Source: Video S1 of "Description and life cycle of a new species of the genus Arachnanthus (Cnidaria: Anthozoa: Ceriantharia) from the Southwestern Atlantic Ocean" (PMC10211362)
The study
The authors describe a new tube-dwelling anemone, Arachnanthus errans, from the anatomy and stinging capsules of preserved adults from Uruguay, and from larvae netted in the surf zone at Cassino Beach, southern Brazil, and reared in the laboratory.

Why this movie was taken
It is the visual record of development and behaviour. Five wild-caught larvae were kept in a small aquarium (15 x 10 cm, 22 to 26 °C, salinity 30 to 34) with about 3 cm of sand and mollusc shell on the bottom, and fed newly hatched Artemia nauplii; three polyps were followed for two years. Filming used a Sony HandyCam. The short video was assembled from part of 523 min of recordings, so it is edited clips, not one continuous sequence. The animals are live, with no fluorescent marker described. No frame interval or scale is given for the video; magnification and lighting may change between clips, and some images may be stills.

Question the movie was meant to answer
What do the larva and the polyp of this species look like, and how does each move, feed and use the water and sediment?

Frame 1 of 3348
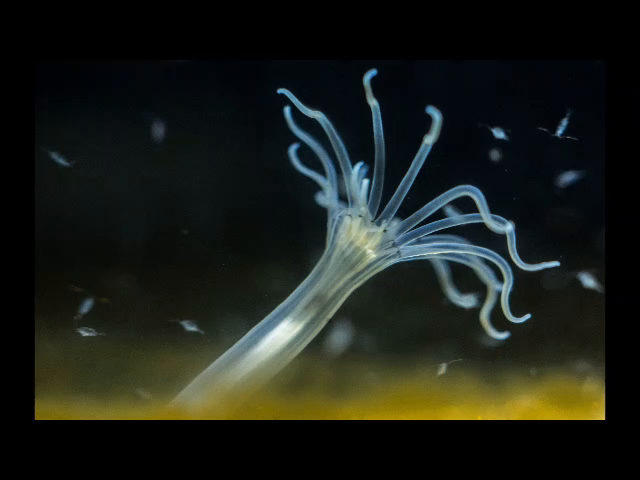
This young tube anemone, *Arachnanthus errans*, is a polyp set up to ambush plankton, and it is extended in feeding posture. Its lower column disappears into the sediment while long marginal tentacles fan into the water, and swimmers with paired appendages, almost certainly the *Artemia* nauplii offered as food, surround it. A few short, upright labial tentacles stand around the mouth. Through the translucent wall, the pale, pleated region beneath the crown is probably the pharynx, and the lengthwise bands are probably mesenteries. Dark pigment marks the tentacle bases.

In ceriantharians generally, fluid in the gut cavity and hollow tentacles acts as a hydrostatic skeleton, and strong longitudinal muscle in the column wall allows rapid withdrawal. Marginal tentacles capture prey with stinging capsules, labial tentacles help pass it to the mouth, and discharged ptychocysts build the tube. No tube is visible here.

The smooth, straight column and long tentacles indicate an inflated, undisturbed animal. Several tips are curled, but I cannot identify captured prey, and one image cannot show whether the tentacles are moving. The film should reveal how this sediment-anchored life differs from that of the larva, which was netted from the water, in movement, feeding and use of the sediment.

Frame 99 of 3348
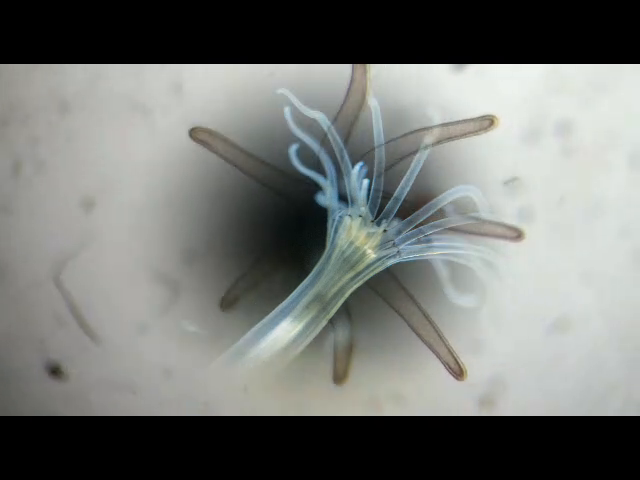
The polyp shows no behaviour over this interval: its tentacles and the surrounding nauplii all hold exactly the same positions, so this is a still photograph and says nothing about how quiet or active the animal was.

A second animal now appears through a dissolve, so the overlap is not a polyp turning into something else. It is probably the larva, a cerinula, seen roughly end-on. At least seven short, blunt marginal tentacles radiate around a centre that the dark ring of the dissolve still hides, so the opacity of the body cannot be judged. Each tentacle has a distinct wall around a paler core, which fits the hollow extensions of the gut cavity known in ceriantharians.

Compared with the polyp's long, slender, curling tentacles, these are fewer, stouter and straighter, as expected of an earlier stage that later lengthens its tentacles and adds new ones. The mouth and any labial tentacles cannot be made out, and swimming is not yet shown.

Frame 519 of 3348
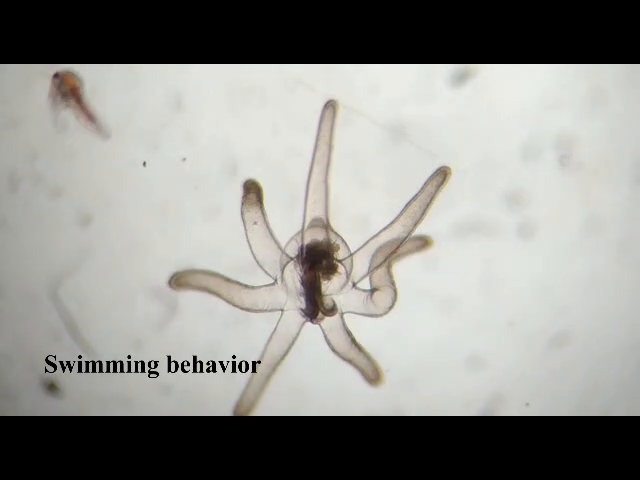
The cerinula swims by using its marginal tentacles as paddles as well as, presumably, for catching prey. It starts with the crown spread, sweeps the tentacles back along the column, and advances mouth first while they fold, past specks in the water that shift far less. The crown then reopens and the larva ends nearly end-on with seven tentacles splayed. The folding is therefore probably the power stroke, driven by muscle in the tentacle walls acting against fluid in their hollow cores. Only one full stroke is shown. Cilia may contribute.

Late on, the tentacles mostly stay spread, and the larva's larger jumps are shared by small specks around it, so a moving dish or moving water carries it then and not a paddling stroke. At the very end tentacles on opposite sides bend and shorten, one of them wrinkling sharply, so contraction is starting in more than one tentacle. The nearby nauplius is not captured.

The body is transparent. A dark axis, probably the pharynx, runs from the mouth to the clumped mesenteric filaments labelled in the film, which in anthozoans secrete digestive enzymes. Small curled lobes at the mouth are probably labial tentacles.

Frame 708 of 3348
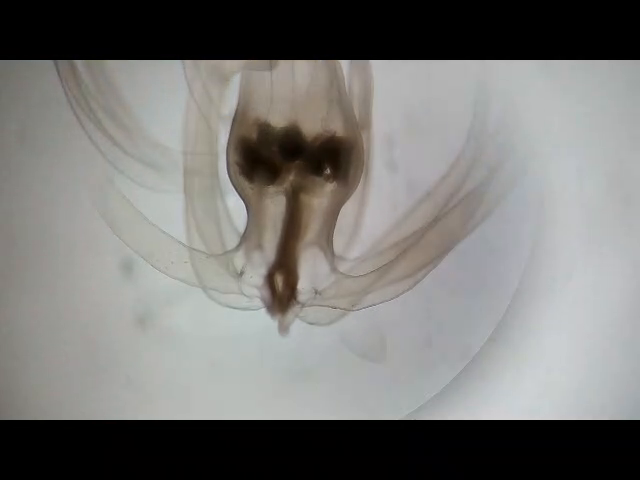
The young larva first draws in its whole crown, and the film then jumps to a larva being reshaped from a swimmer toward a burrower. In the closing moments of the swimming clip, nearly all the marginal tentacles shorten and curl in at their tips, most to about half their reach. They do not sweep back along the column, so this looks like withdrawal and not another stroke, with excitation probably spreading around the crown's nerve net. The field had just been shifting, so a jolt is a plausible trigger; the nauplius is not touching the larva.

The next clip is captioned as some days later. The column now swells around the mesenteric filaments and tapers to a pointed aboral end. Other ceriantharians dig in aboral end first, so the cone may prepare this larva to enter sediment, though no burrowing is shown. Growth of the column wall and mesenteries could shape it, and so could a posture held by wall muscle against gut fluid.

The long, thin-walled marginal tentacles curve back beside the column, some about as far as its tip. The pharynx leads to dark filaments now massed in about three lobes. The animal turns by roughly a quarter circle, mostly late in the clip, with no clear paddling stroke. Cilia might turn it, but dish movement is equally possible.

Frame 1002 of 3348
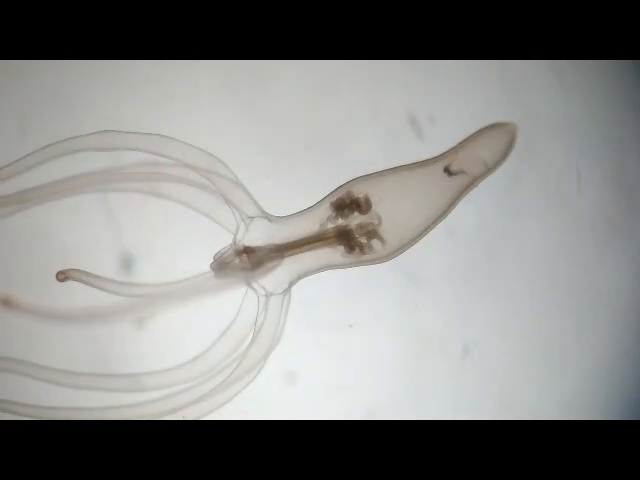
The larva is working its column as a hydrostatic skeleton while its digestive tissue grows more elaborate. Within this new clip, the aboral end changes from a smooth cone to a narrowed, blunt tip behind a bulge, becomes conical again, then bends and narrows. Local contraction of wall muscle probably displaces gut fluid, so the pointed shape is at least partly a changing muscular posture. Similar movements could push into sediment, but here there is only open water.

The filaments now resolve into pale and dark loops behind the pharynx, where the captions identify convoluted new mesenteries and protomesenteries. Coiling probably packs more secretory and absorptive surface into a small gut. Two dark curved threads near the aboral end shift and reorient; the film's arrow marks them as acontioids, the threads that Arachnanthus carries on certain mesenteries [PMC5904562]. Their attachment cannot be seen here.

The body swings through roughly a quarter turn without a paddling stroke, its tentacles arching forward around the mouth. Cilia, column bending or dish movement could cause this.

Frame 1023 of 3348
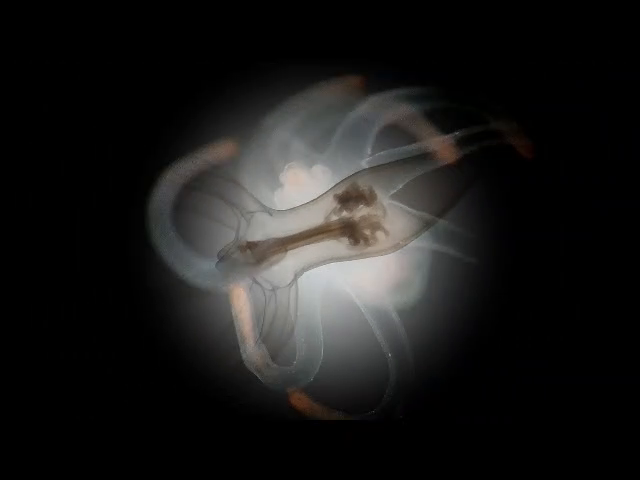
The larva's acontioids are moving while its body wall stays almost still. Near the aboral end, the two dark threads so labelled go from lying close together to clearly apart and reoriented, yet the column outline and the coiled filaments behind the pharynx barely change. That makes squeezing by wall muscle a weaker explanation here. Gut fluid stirred by the gastrodermal cilia known in anthozoans may swing them, or the threads may bend on their own. The marginal tentacles shift only slightly, with no paddling stroke.

A transition then overlays another animal, lit from the side, so the overlap is not a change in this larva. Its tentacles curl strongly and end in dense, coloured tips. The first larva's curled tip is also darker than its shaft, so pigment, or packed stinging capsules, may already be concentrated there. The pale, lobed cluster may be labial tentacles around the mouth, but stage and behaviour cannot yet be judged.

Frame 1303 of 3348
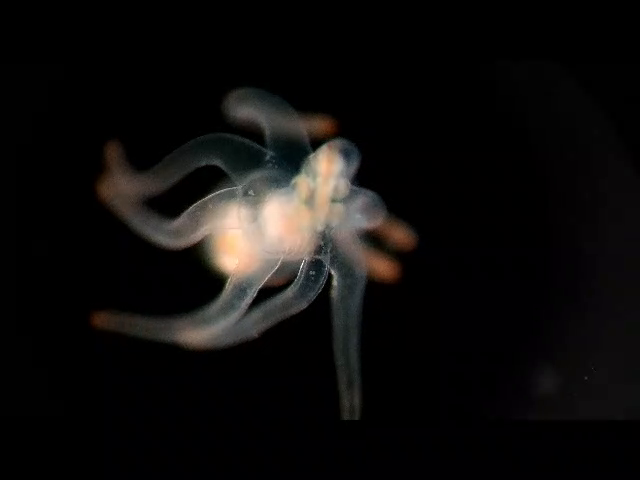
The larva is handling prey at its mouth but is not seen to swallow it. In this new clip the labial ("oral" in the caption) tentacles cluster around a small body with a dark red eye spot and fringed appendages, almost certainly an *Artemia* nauplius, confirming my guess that the lobed cluster was labial tentacles. They then curl outward and back, and the prey juts from the mouth with its eye end outermost. The captions call this intake followed by regurgitation. The animal tilts from a mouth-on to a side view at the same time, so part of the apparent outward movement is a change of angle, and the prey is still held by its inner end when the clip finishes.

If it is rejection, the labial tentacle muscles probably open the grip while pharyngeal muscle or cilia push outward. A full gut, unsuitable prey or disturbance could trigger it.

The marginal tentacles curl inward, one arching across the mouth, then swing away. That could be prey handling, though none visibly transfers food. The warm-coloured masses behind the pharynx are probably mesenteric filaments, perhaps with earlier food.

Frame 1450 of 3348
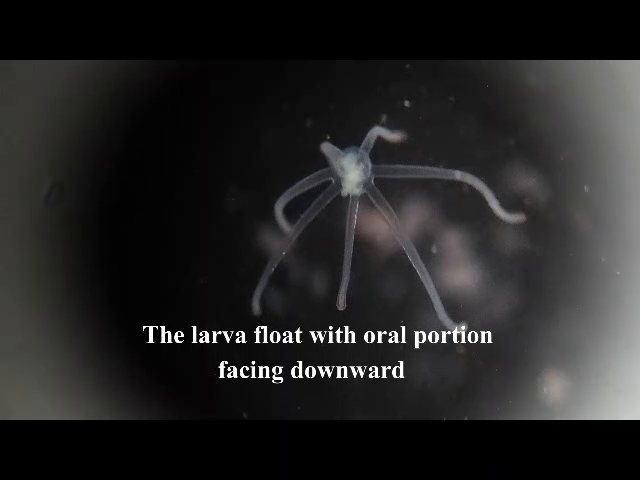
The larva is floating with its crown spread, a posture that probably slows sinking while holding a net of stinging tentacles open in the water. The caption says the mouth faces down. When the rounded column is seen end-on, about seven marginal tentacles radiate around it, which fits a view onto the aboral end, though the picture cannot itself show which way is down.

The larva travels across the dish, turns back and finally tilts into side view, while the blurred objects beyond it stay fixed. Dish movement, which I could not exclude in earlier clips, therefore does not explain this travel. Suspended specks shift far less, making simple drift less likely, though currents may differ with depth.

The tentacles stay extended through most of this path, with only their tips hooking and no clear paddling stroke, so ciliary gliding is the likelier drive. At the end they arch to one side of the column; muscular bending, drag or the tilted view could explain that. No prey capture is visible.

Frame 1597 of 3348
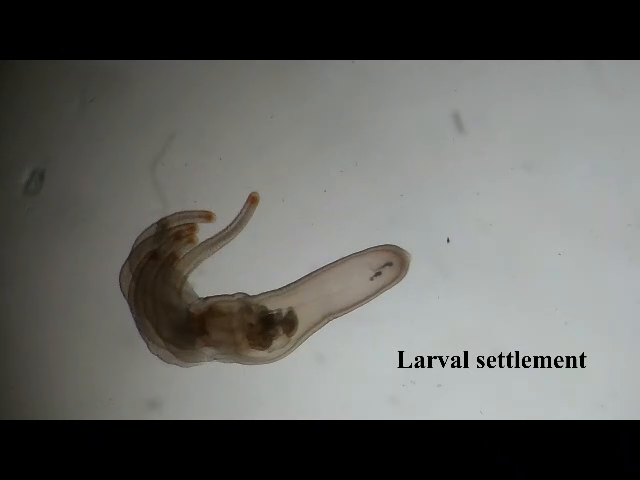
The larva is now bending its column like a worm instead of swimming, movements that would suit probing for a place to dig. In this new clip, captioned settlement, the column is a long, blunt cylinder. Shallow bends form and smooth out along it, then its aboral half swings toward the side where the tentacles curl, while the crown and background marks barely move. Dish movement therefore cannot explain the swing. Wall muscle shortening more on the concave side probably bends the fluid-filled column, and the wrinkled wall near the crown fits local contraction.

The marginal tentacles stay bundled, but one straightens and lifts free as its neighbours draw back, so each is controlled separately. Their tips are densely pigmented.

The dark threads keep turning near the aboral end, in the same place as the acontioids labelled in the earlier clip. No sediment, penetration or tube is visible, so settlement rests on the caption; ceriantharians generally settle by burrowing rather than attaching with a basal disc.

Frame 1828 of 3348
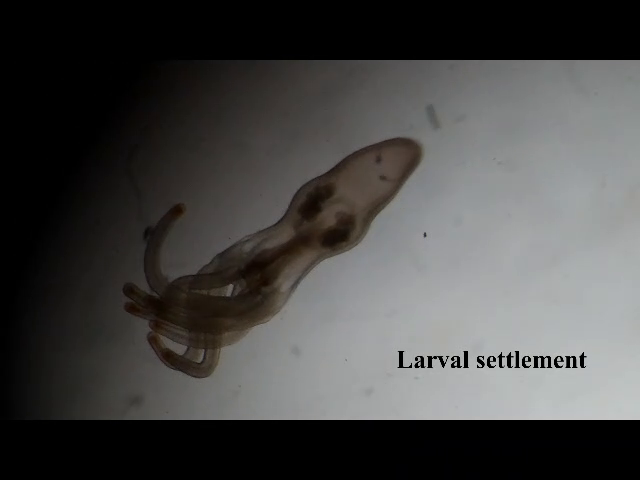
The larva now reshapes its column as well as bending it, in a squeeze-and-swell pattern that could drive an aboral-end-first burrow. The aboral half first swings further, then the column straightens toward the crown's axis. A bulge persists around the mesenteric filaments while the tip narrows to a small knob and then refills into a broad cone. Circular muscle probably squeezes fluid out of the tip, and its relaxation lets fluid return. In sediment, a narrow tip could penetrate and a swollen region could anchor, as in other soft-bodied burrowers, but this is one partial cycle in open water, with little net travel.

The filaments, earlier one clump, now lie as two dark masses either side of the midline, and the pharynx looks longer and narrower. The clear aboral chamber shortens as the region nearer the mouth lengthens, so internal tissue probably shifted, although the body rolling about its long axis could also separate the masses.

The marginal tentacles swing to trail beyond the mouth, which would keep them clear of a digging column. The dark threads reorient but stay near the tip.

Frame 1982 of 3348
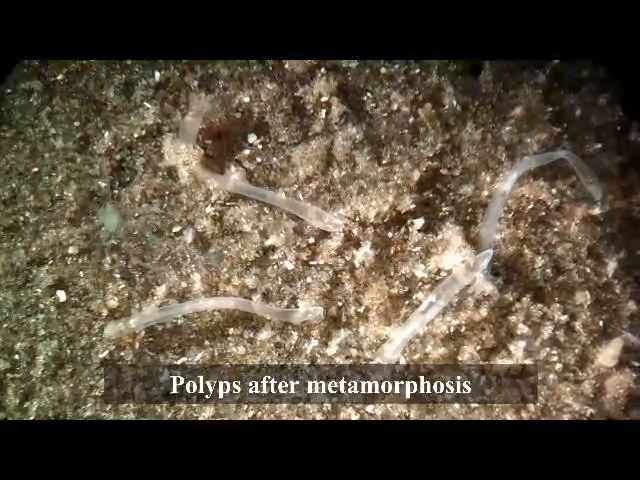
The polyps have moved from open water onto the sand, and they stay almost motionless there. Just before the cut, the larva stretches, narrows its aboral tip and trails its tentacles almost parallel behind the mouth. It shifts aboral end first past fixed background specks, more travel than I reported earlier, which strengthens the idea of a burrowing posture. Circular muscle probably lengthens the column while longitudinal muscle relaxes.

The new clip, captioned as after metamorphosis, skips the transformation itself. Slender, translucent, worm-like bodies lie across the sediment, probably polyp columns with contracted crowns; tentacles or soft empty tubes are also possible, because no mouth or crown can be resolved. The arched one bends slightly more while its neighbour's tip stays fixed, suggesting weak wall-muscle activity.

A suspended particle drifts past, so this is live footage and the quiet is real. The exposed bodies suggest these polyps can lie outside the sediment, but no burrowing, feeding or crawling is seen.

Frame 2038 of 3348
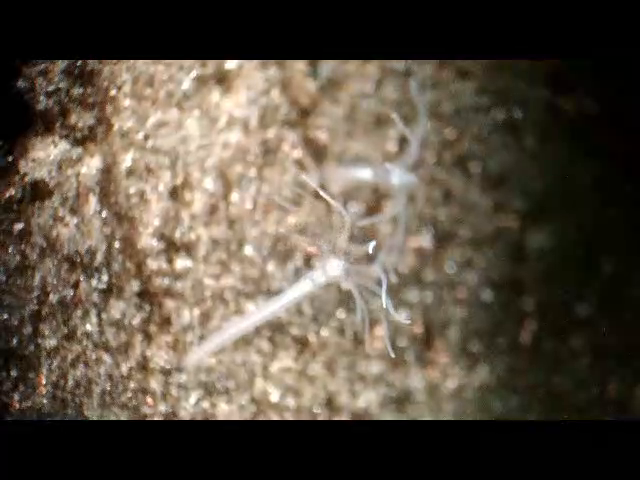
The polyps first stay at rest, then appear in a different clip with their feeding crowns open. In the first clip, the columns keep their shape and position on the sand, allowing for a closer camera view. The arched one leaves the picture only because of that closer view, so its bending does not continue visibly. Pale irregular patches inside the overlying column are probably mesenteries and filaments. The small pale lobes beside its pointed end may be the arched polyp's contracted crown, but I cannot trace the join.

After a dissolve, two polyps hold slender marginal tentacles splayed in several directions around a pale oral region. Opening such a crown probably requires longitudinal muscle to relax while gut fluid fills the hollow tentacles, which widens the area for prey contact. The opening itself is not shown. The nearer column lies obliquely over the sediment, and whether its far end is buried is unclear. Neither a tube nor captured prey is visible.

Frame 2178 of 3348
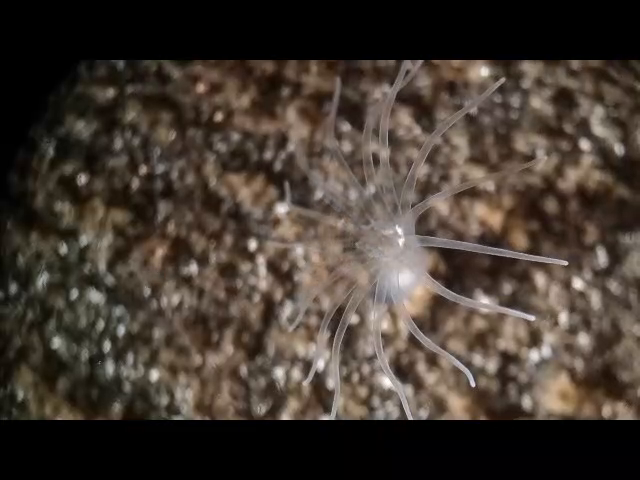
The polyps hold their feeding crowns open and wait, which suits an ambush predator that lets the water bring its prey. In the first clip the tentacles of both animals keep the same splay apart from a small shift of the whole view, and no prey is handled. The caption places this after tube building, so my earlier remark that no tube was visible needs caution: the pale cylinder below the nearer crown could be a thin tube or the bare column. Sand grains, which often coat ceriantharian tubes, are not evident on it.

A cut then shows a polyp crown from closer, with roughly fourteen slender marginal tentacles radiating over the sand, about twice the larva's seven. If this is a later stage, the polyp has added tentacles, which ceriantharians do at a growth zone on one side of the crown, widening its capture area. Gut fluid probably keeps these translucent tentacles extended. The column is hidden, perhaps beneath the crown in sediment, and the pale centre cannot be resolved into mouth and labial tentacles.

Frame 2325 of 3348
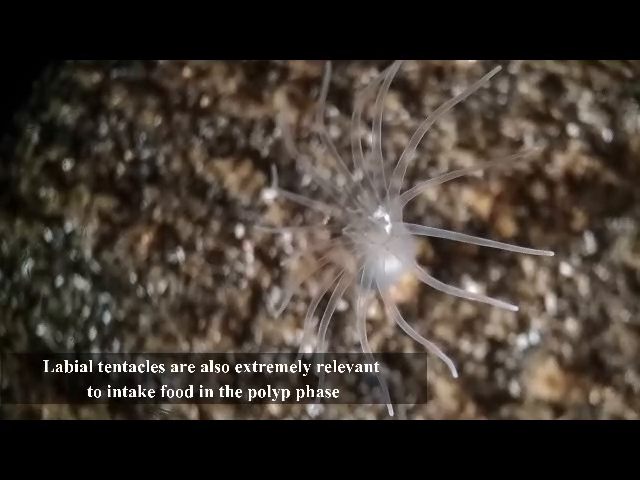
The polyp now strikes at prey: a small, elongate body, probably an *Artemia* nauplius, touches one marginal tentacle near its tip, and the tentacle snaps in to the mouth. After a long still wait the body appears at the tentacle, and within a few frames that tentacle is doubled into a short hairpin with its free end over the oral disc. About three neighbours on the same side shorten too, one swinging up toward the vacated place, and re-extend quickly while the rest of the crown keeps fishing.

Longitudinal muscle in each tentacle probably pulls it in, and gut fluid refills the hollow core as the muscle relaxes. Discharged stinging capsules probably hold the prey. Because the response stays local, contact probably excited only nearby tentacles instead of triggering withdrawal of the whole animal.

The struck tentacle stays folded at the mouth longest, then swings outward with its tip still bent back on itself, which accounts for its swollen-looking end. Its full extension is shown only after a dissolve, so that recovery is not continuous. The caption says marginal tentacles catch prey, and this supports it, but the prey is lost from view once the tentacle folds, so neither its release at the mouth nor the captioned role of the labial tentacles is visible yet.

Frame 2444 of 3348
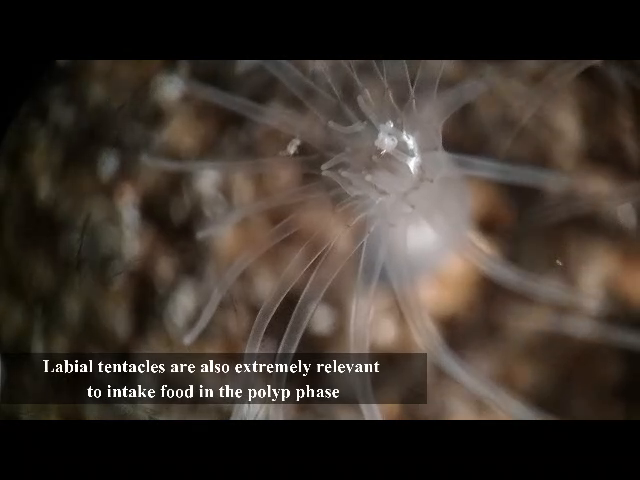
The polyp keeps its marginal crown spread while its labial tentacles tend the mouth, the inner half of a two-ring feeding system. A closer view now resolves these labial tentacles: at least half a dozen short, blunt fingers with darker tips around a rounded, pale body that is probably the inflated upper column.

A whitish, fringed lump sits at the mouth among them and is probably prey, although glare on the oral disc obscures its edges. One labial tentacle beside it curls and shifts slightly, probably by contracting its own muscle, while the others barely move. That fits holding or probing food, but the lump does not visibly enter, so the captioned intake is not yet shown.

A second small body, shaped like a nauplius, flexes just outside the labial ring without getting away, so it is probably stuck to a marginal tentacle and waiting its turn. A smaller particle drifts between other marginal tentacles without provoking a strike. They probably respond to direct contact, or to chemical cues together with touch, as in other cnidarians. The doubled tentacle outlines at the end reflect a dissolve, not another snatch.

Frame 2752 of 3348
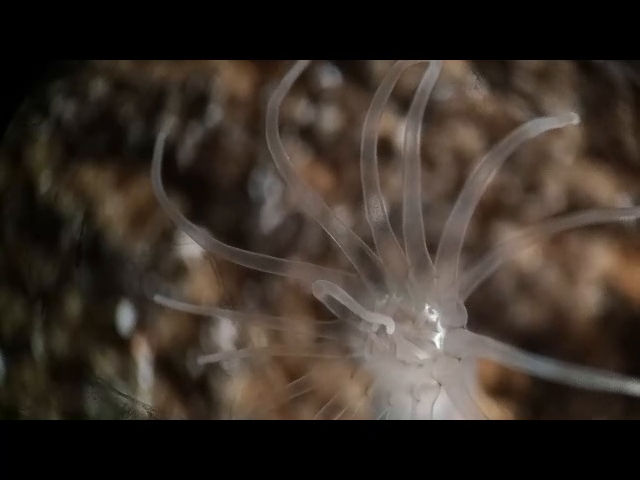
The polyp now uses both tentacle rings together, with marginal tentacles carrying prey to the labial tentacles while the rest of the crown keeps fishing. A flexing body, probably a nauplius, lies against one marginal tentacle, which bends into a tight loop and brings it to the labial ring, where a labial tentacle meets it. A tentacle from the other side then arches over the whitish lump at the mouth, its tip reaching the labial tentacles opposite. Longitudinal muscle shortening along one side of each hollow tentacle probably makes these bends.

A small bright body, the same prey or another, next shows at a labial tentacle tip and slips outward. Marginal tentacles on that side jerk, and one coils around it and carries it back toward the mouth. After a brief dissolve, a tentacle keeps its hooked tip among the labial tentacles. This is clear transport by the marginal tentacles, although release from the tip into the mouth is not seen.

The lump disappears while the arching tentacle covers the mouth, and the labial tentacles later appear more folded inward. Swallowing is likely, with pharyngeal cilia or muscle drawing food in, but removal or concealment by glare remains possible. Toward the end, marginal tentacles on opposite sides begin to shorten and hook.

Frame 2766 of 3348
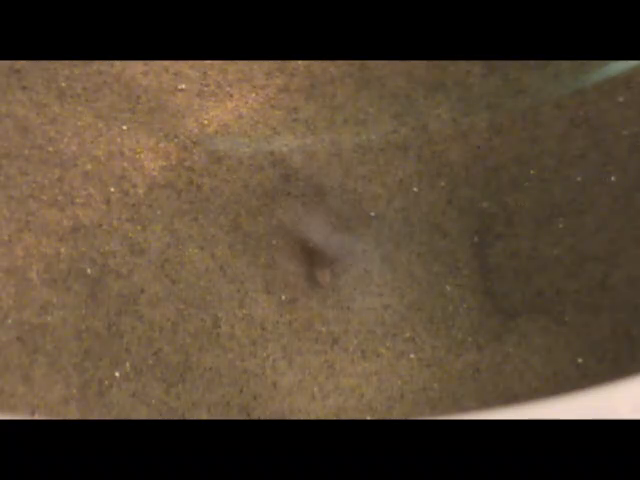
The polyp goes on drawing in much of its marginal crown, a broader response than the local strike seen before. Tentacles on opposite sides, already shortening, hook more strongly at their tips and others begin to follow, while the one bent over the mouth keeps its tip on the oral disc. The bases and upper column barely move, so this is not whole-animal withdrawal and a camera shift cannot explain it. The longitudinal muscle of several tentacles probably shortens together. Such spread suggests that the nerve net is carrying excitation around the crown, perhaps triggered by food at the mouth, although disturbance would look similar.

The clip then dissolves to even sand in a container. The dark mark near the centre, with a paler blunt end, is probably a small polyp lying on the surface and not a burrow opening, while the pale streak beside it is left over from the dissolve. No movement of this animal can be judged yet.

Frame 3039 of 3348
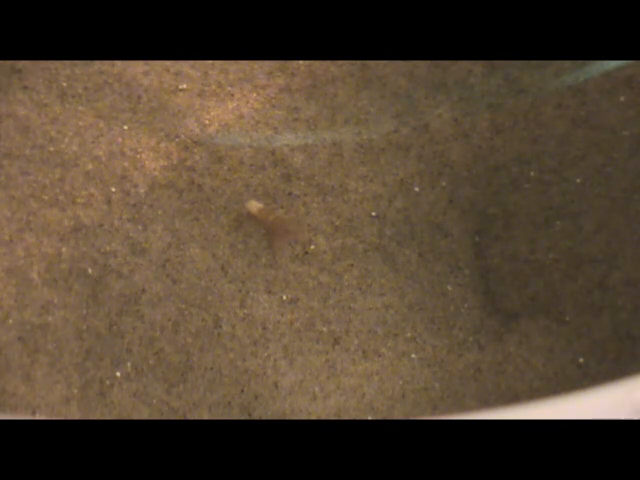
The polyp has left any tube and is wandering over the open sand, the free-living phase captioned "errantia" and echoed in the species name *errans*. Its blunt, pale end generally points the way it travels, while a browner, diffuse part trails and finally flares into a fan. That fits a column moving aboral end first with the tentacles swept behind, like the late larva, though I cannot resolve the mouth.

The polyp first pivots slowly almost in place. After an abrupt jump in position and heading, probably an edit, it travels round one full loop, turning in the same rotational sense as before, and then heads steadily away for about two body lengths while marks in the sand stay fixed. The pale end leads through loop and straight run alike, which argues against passive drift. Cilia may propel it, with wall muscle held shorter on one side to steer the loop, but no squeezing wave is visible, and I cannot tell crawling from swimming just above the bottom. Wandering probably lets it find a better burrow site, though it does not dig here.

